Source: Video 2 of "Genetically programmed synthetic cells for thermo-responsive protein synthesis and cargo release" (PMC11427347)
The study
The authors build synthetic cells, which are non-living giant lipid vesicles (POPC membrane) containing a cell-free protein expression mix (PURExpress) and a DNA template. They test whether an RNA thermometer, an mRNA hairpin covering the ribosome binding site, can put protein production under temperature control.

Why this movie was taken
The vesicles carry the gene for alpha-hemolysin, a pore-forming membrane protein, under control of thermometer RNAT3-1. They also contain calcein, a small fluorescent dye (green), which shows where the dye is; the protein itself is not labelled. The sample was incubated at 42 °C for 30 min, then moved to a widefield fluorescence microscope and kept at room temperature. Single panel, fluorescence only. Pictures are stated to be taken every minute for 3 h, but the file has 71 frames and no printed clock, so the exact time span and frame interval shown are unsure. Scale bar 40 µm. Vesicles vary in size and are not stated to be anchored.

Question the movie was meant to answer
What happens to the calcein signal of individual vesicles over time after the incubation, and is it the same in all of them?

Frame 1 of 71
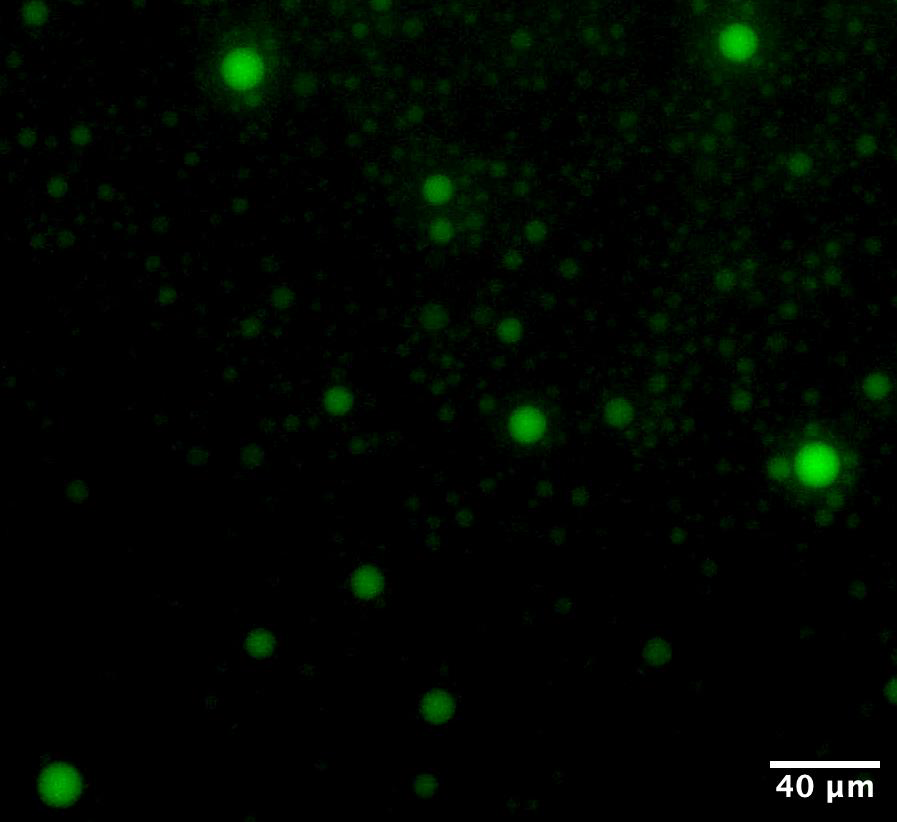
Each synthetic cell here is a POPC vesicle enclosing a cell-free transcription and translation mix, DNA encoding alpha-hemolysin, and calcein. T7-type transcription in such mixes should make mRNA whether warm or cool, but the RNAT3-1 hairpin is designed to hide the ribosome binding site until heat melts it. During the 30 min at 42 °C, ribosomes could then translate alpha-hemolysin. In other work its monomers bind membranes and assemble into heptameric pores about 1.4 nm wide at the narrowest point, large enough for calcein (about 0.6 kDa) but too small for ribosomes or DNA. Calcein loss would therefore be an indirect, delayed report of pore formation. At room temperature the hairpin should close again, though protein already made could still assemble.

At this first time point many vesicles still hold their dye: they are filled, round and well above the dark surroundings, so their membranes are intact and not freely leaking calcein. The population is very mixed, from roughly 16 µm across down to a few micrometres. The small vesicles look dimmer, but widefield collects light through the whole vesicle depth, so a short path probably explains much of this; unequal loading or earlier leakage cannot be excluded. Only each vesicle's later change can tell.

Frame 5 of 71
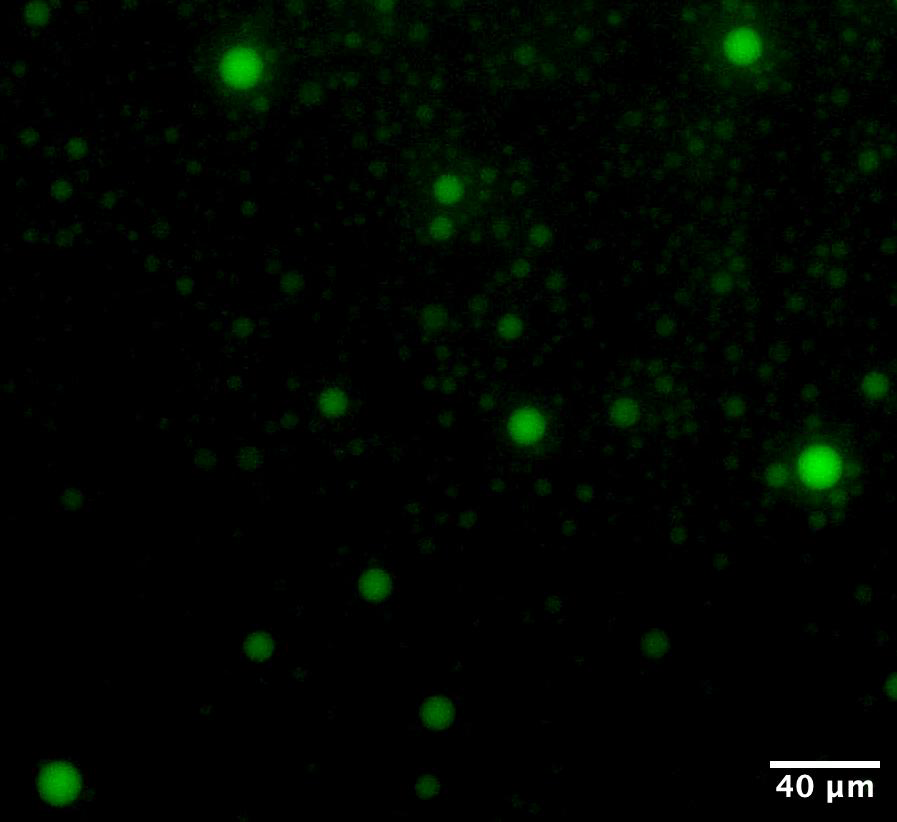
Nearly all the synthetic cells are still holding their calcein, but one has lost its signal. A vesicle about 9 µm across, in the crowded region between the two large vesicles on the right, keeps similar brightness for three frames, then is absent from the fourth and fifth while its neighbours stay visible. The loss takes no more than one frame interval, with no clear dimming beforehand.

If the dye left through alpha-hemolysin, this vesicle probably had many pores: one pore should take hours to empty such a volume, so emptying within a minute or a few would need on the order of a hundred. Sudden membrane rupture would look the same, as no membrane label shows whether an empty shell remains. Drifting out of focus is less likely but possible, since the vesicles shift by a few micrometres and are evidently not anchored.

The largest vesicles hold steady, which argues against strong bleaching. They may lack enough pores so far, or simply have more dye to lose per unit of membrane.

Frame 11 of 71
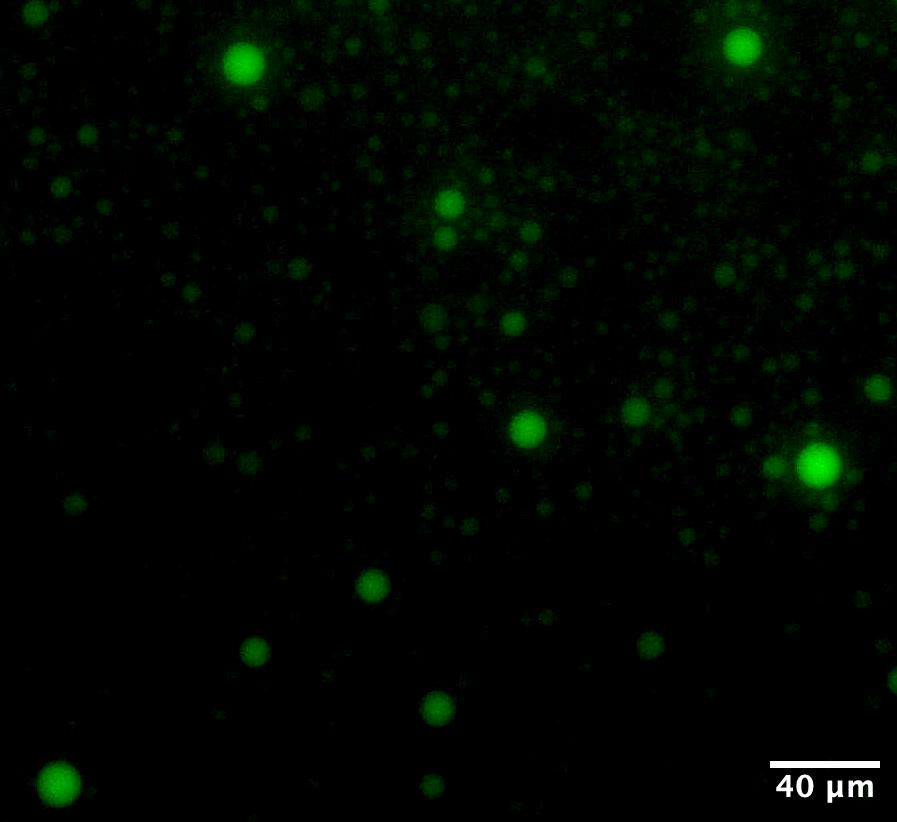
A second synthetic cell has lost its calcein, again in an all-or-none way. This vesicle, about 11 µm across and left of the bright central one, stays round, sharp-edged and similarly bright through frame 8, then is gone in frame 9 and does not return. With no blurring or large shift beforehand, it is unlikely simply to have drifted out of focus.

Emptying within one frame without a dim intermediate would require many alpha-hemolysin pores opening nearly together, so whole-membrane failure becomes a serious alternative. Pores could themselves cause it: in red blood cells, small solutes enter through such pores while trapped macromolecules draw in water until the membrane bursts. No swelling is visible here, and spontaneous rupture without pores also fits.

Vesicles of similar or smaller size still hold their dye, which weakens my earlier idea that size alone sets the timing. Differences in encapsulated DNA, ribosomes or enzymes probably contribute, as could chance differences in membrane stability.

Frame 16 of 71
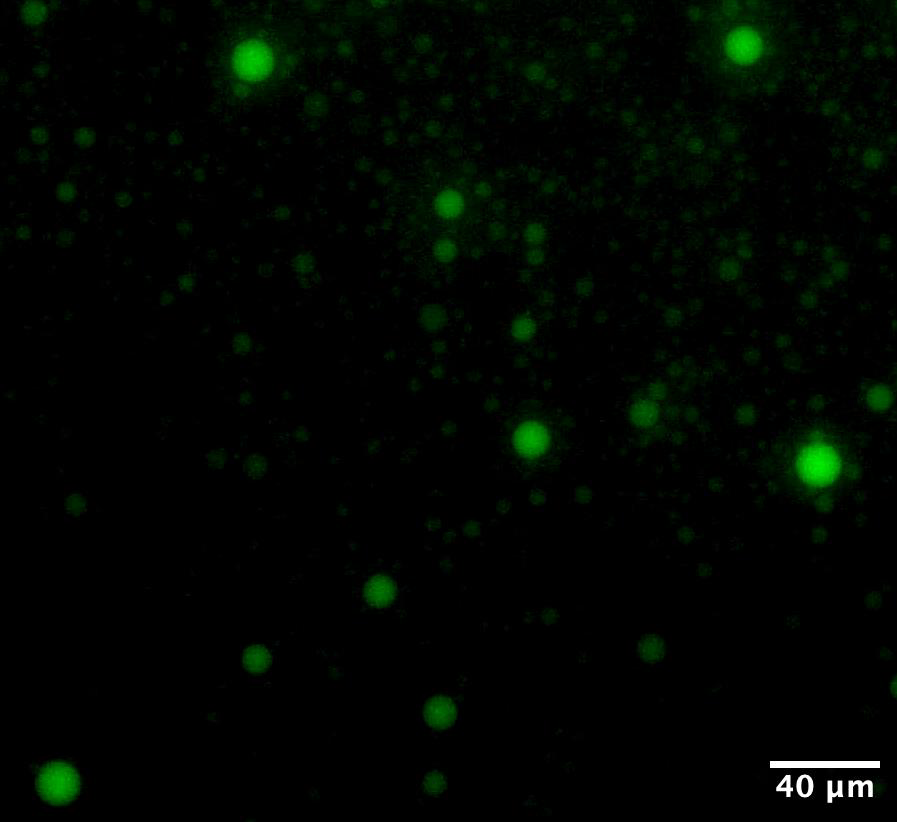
Two more synthetic cells have lost their calcein, both abruptly. The first, roughly 9 to 10 µm across and beside the brightest large vesicle on the right, is still filled in frame 12, absent in frame 13 and does not return. The large neighbour keeps its brightness and size, so whatever failed was specific to one membrane rather than a local change in the surrounding solution. Fusion with that neighbour, or slipping behind it, would have kept the small vesicle's light in the pair; instead their combined signal drops by about as much as the small one had contributed, so its dye really left. The second, a dimmer vesicle of about 8 µm among the small ones above the bright central vesicle, holds a steady signal through frame 14 and is gone in frame 15.

The four losses are scattered in time, which fits each vesicle reaching its own threshold, probably as already-made alpha-hemolysin assembles, but random rupture would look similar. No trackable vesicle shows clear, progressive fading, so slow leakage through a few pores is not yet evident. Most synthetic cells still retain their dye.

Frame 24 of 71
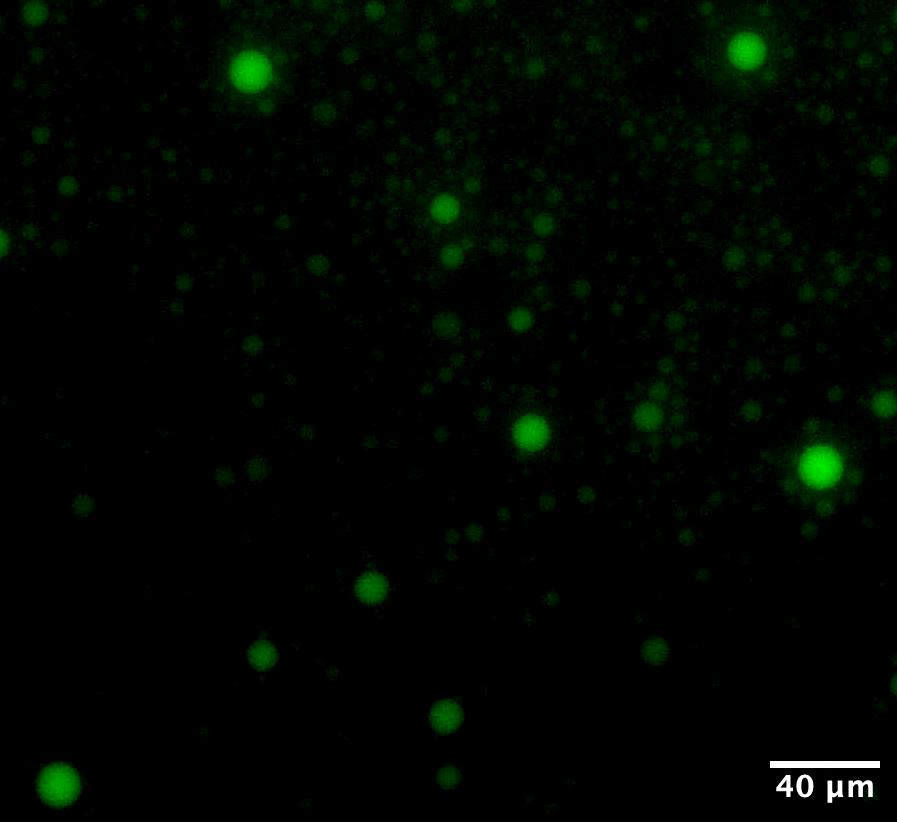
A fifth synthetic cell has lost its calcein, again in one step. This vesicle, about 8 µm across, is still filled in frame 19, and by frame 20 its calcein signal is gone and does not return, although its neighbours remain. It had no large vesicle beside it, so fusion with or hiding behind a neighbour is unlikely here. Rapid emptying through many alpha-hemolysin pores and outright rupture still look the same.

The losses, at about frames 4, 9, 13, 15 and 20, are not speeding up. If pores cause them, that would fit a limited stock of protein made at 42 °C, with the hairpin now probably shut, but five events are too few to separate this from random rupture. The larger vesicles and most of those 8 to 11 µm across keep their dye without clear fading, so response remains strongly individual. The vesicle appearing at the left edge drifted in.

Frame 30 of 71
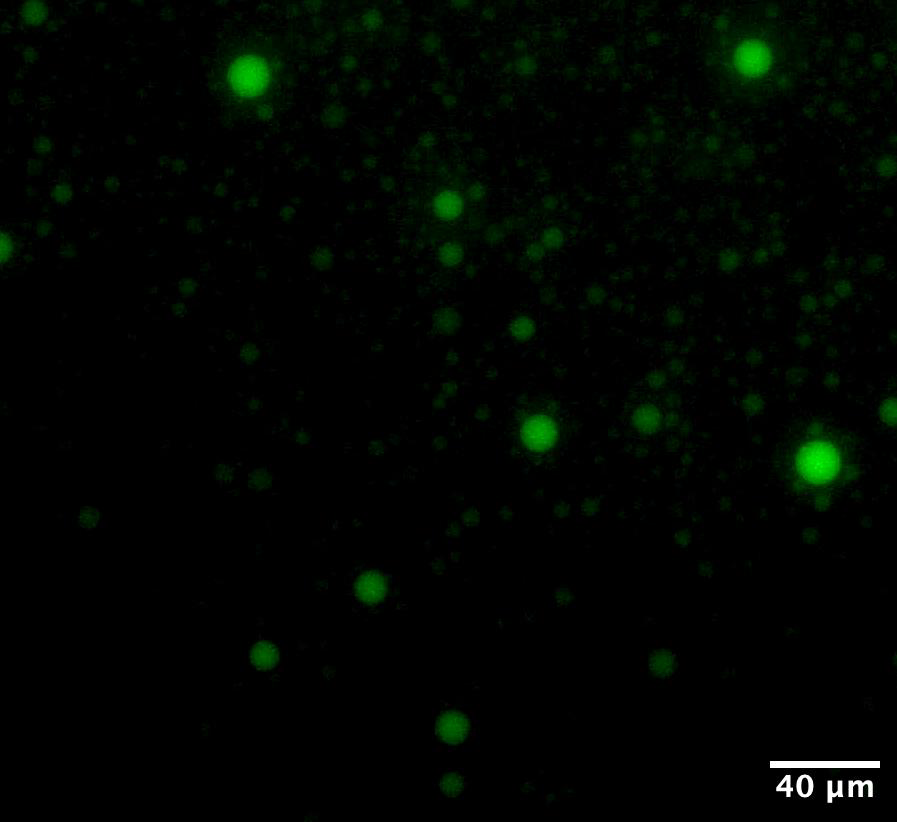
One of the largest synthetic cells has now emptied, and this loss has a visible intermediate. The vesicle, about 16 µm across and isolated, keeps its calcein bright and steady through frame 27, is a faint round body at the same place in frame 28, with its centre about a quarter as bright, and is gone by frame 29. Free calcein would disperse in well under a second, so the faint body is probably a still-closed membrane holding its remaining dye. That argues against one complete burst, but leakage through many alpha-hemolysin pores and a brief rupture that resealed and then failed again both fit. In the study's companion movie, one synthetic cell making a green fluorescent protein and no hemolysin passes through the same faint round stage. That protein is too big for the hemolysin pore, so a dim intermediate is not a signature of pores. Defocus is unlikely, because the signal falls without spreading.

The long hold followed by fast emptying suggests an abrupt onset rather than slow build-up of pores. If pores did it at equal speed, this vesicle would need five to six times the pores of a 9 µm one, so large size does not protect. The other large vesicles still retain their dye.

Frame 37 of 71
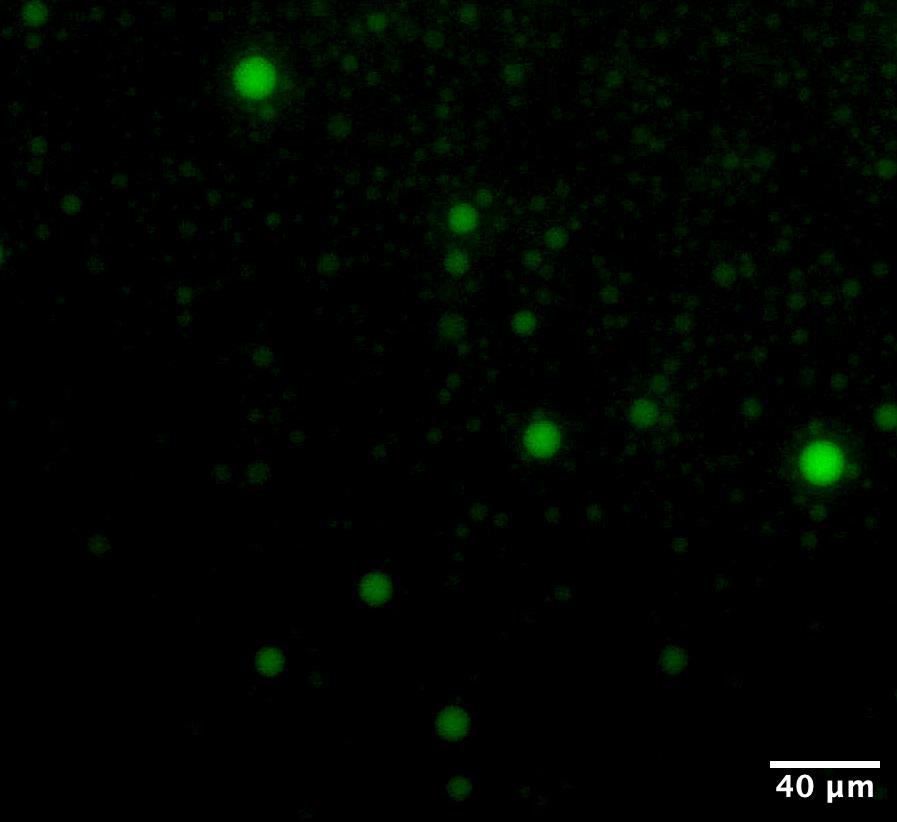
A second of the largest synthetic cells has now emptied, the seventh clear loss so far. This vesicle, about 14 to 15 µm across in the crowded upper right, holds its calcein at similar brightness and size through frame 36, and by frame 37 both its body and its surrounding glow are gone. Defocus would spread that light rather than remove it, and no large neighbour is there to fuse with or hide it, so the dye almost certainly escaped and diluted into the bath.

Unlike the previous large vesicle, this one shows no dim intermediate. Emptying through many alpha-hemolysin pores could simply fall between two frames, but rupture, perhaps promoted by pores, fits equally well.

The two brightest remaining large vesicles are at least as big and still full, so similar size does not mean similar timing. Unequal protein yield or chance membrane failure probably separates them. Their steady signal also argues against bleaching or a shared change in the bath.

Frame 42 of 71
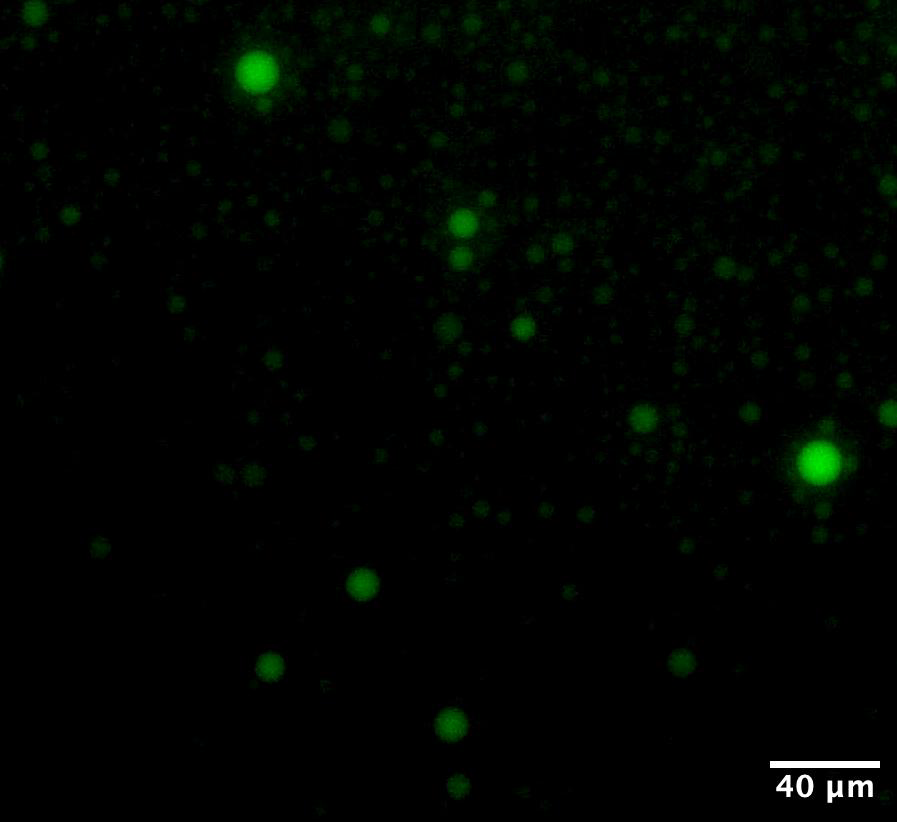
Two more synthetic cells have clearly emptied, one small and one large, in consecutive frames. The small one, about 8 to 9 µm across and isolated to the left of the central pair, keeps a flat signal through frame 38 and is gone in frame 39. The third large vesicle to go, about 14 µm across and the bright one near the centre, keeps its round outline and its full calcein signal through frame 39, then both body and glow are gone in frame 40. The two lie far apart, with filled vesicles between them, so their closeness in time is probably chance rather than a shared disturbance. No larger neighbour could have hidden or absorbed either, so the dye probably escaped into the bath, through many alpha-hemolysin pores or a burst membrane. A smaller vesicle in the cluster to the right of the large one is also lost at frame 42, while the vesicles touching it stay in place.

These make nine clear losses, from 8 to 16 µm and in mixed order, so size does not set the timing. My early dye-per-membrane argument was too simple: protein made inside should also scale with volume, largely offsetting it. The two brightest vesicles remain full.

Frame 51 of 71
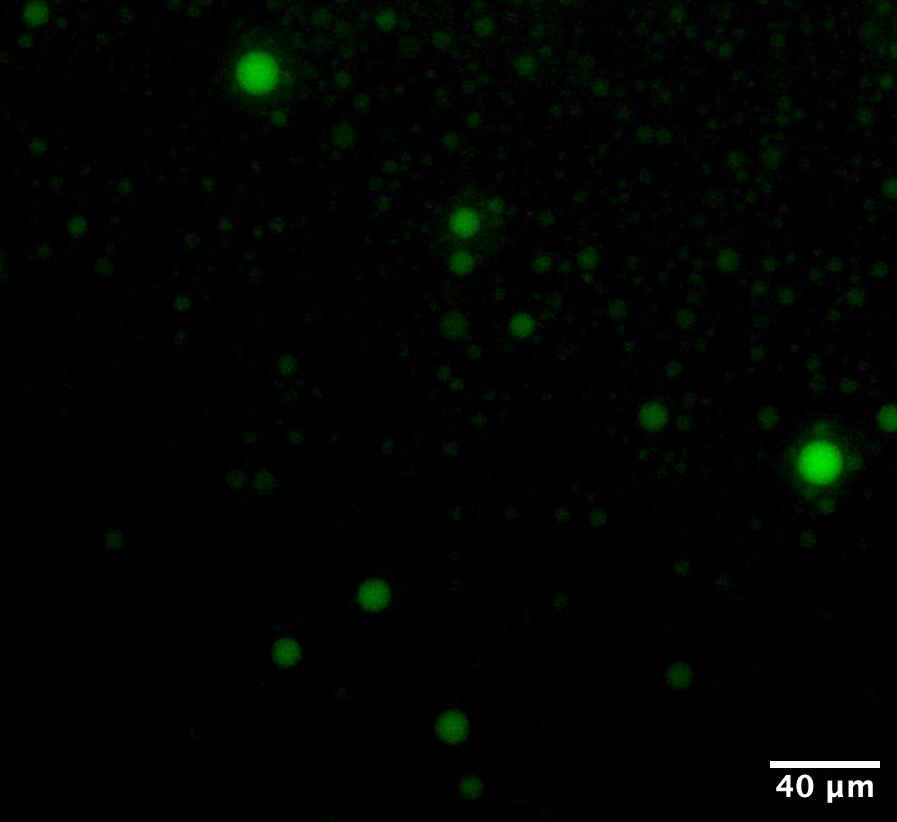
The system is mostly holding its calcein over this interval: every trackable large vesicle, including the two brightest, stays filled without clear fading. One small synthetic cell, about 6 µm across and second in the loose row of five below the centre, is the only likely new loss. It keeps its signal through frame 49 and is missing from frame 50, while the other four keep their order and remain visible. Abrupt emptying through alpha-hemolysin pores or rupture fits, but a vesicle this dim and mobile could also have left focus.

The nine clear losses so far came one to nine frames apart, so this quiet stretch among the large vesicles could be chance. It also fits a fixed protein stock running out with the hairpin closed, and survivors that made too little.

Retention does not prove that a membrane has no pores. By the same estimate as before, a single pore would need many hours to drain a 16 µm vesicle, so the large survivors could carry a few and still look unchanged.

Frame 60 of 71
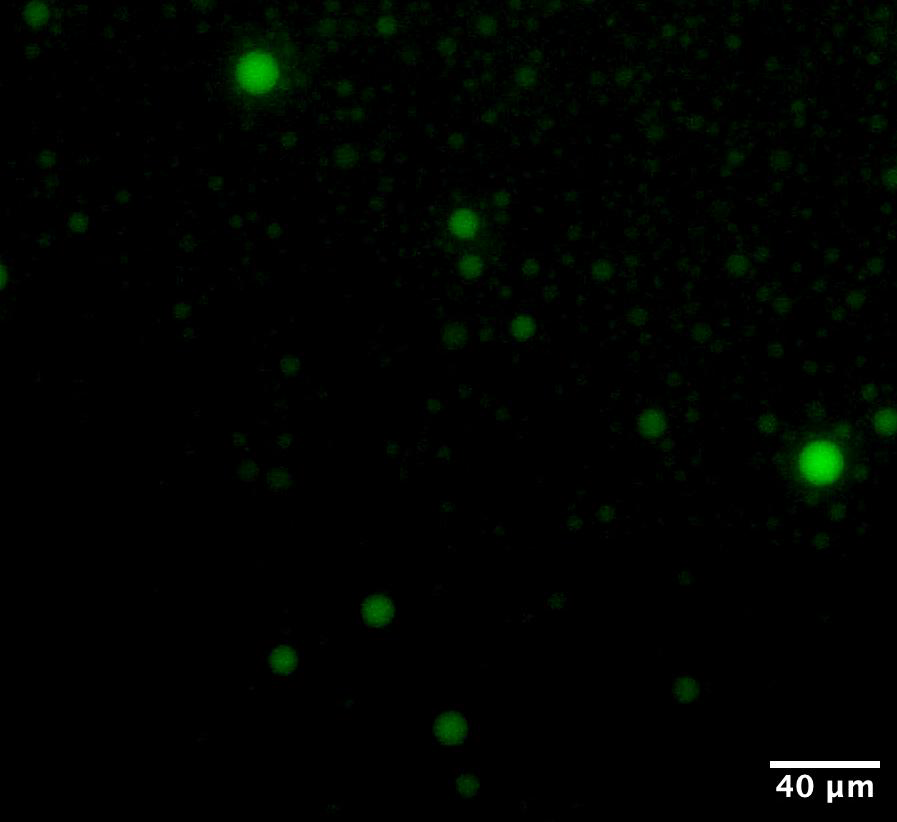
The synthetic cells are again mostly retaining calcein, and the only likely new loss is another small one. An isolated vesicle about 7 µm across, at the lower left, is filled in frame 51 and missing from frame 52 onward, while the pair nearest to it stays visible. Rapid escape through alpha-hemolysin pores or rupture fits. Loss of focus is less likely, because it neither blurs nor dims beforehand.

None of the trackable large vesicles has emptied since frame 40. That says little by itself: three of the five brightest large ones had already gone, so I would expect about one loss from the remaining two in these 20 frames. Counting small vesicles too, three likely losses since frame 40, against nine clear ones in the first 40 frames, is close to what fewer remaining vesicles would give. A falling hazard, as if translation were now shut off by the closed hairpin and the most pore-prone vesicles used up, is therefore possible but not shown.

The survivors, including the two brightest, show no clear fading over this interval, so there is still no sign of graded leakage. The vesicle at the left edge moved into view from outside the field.

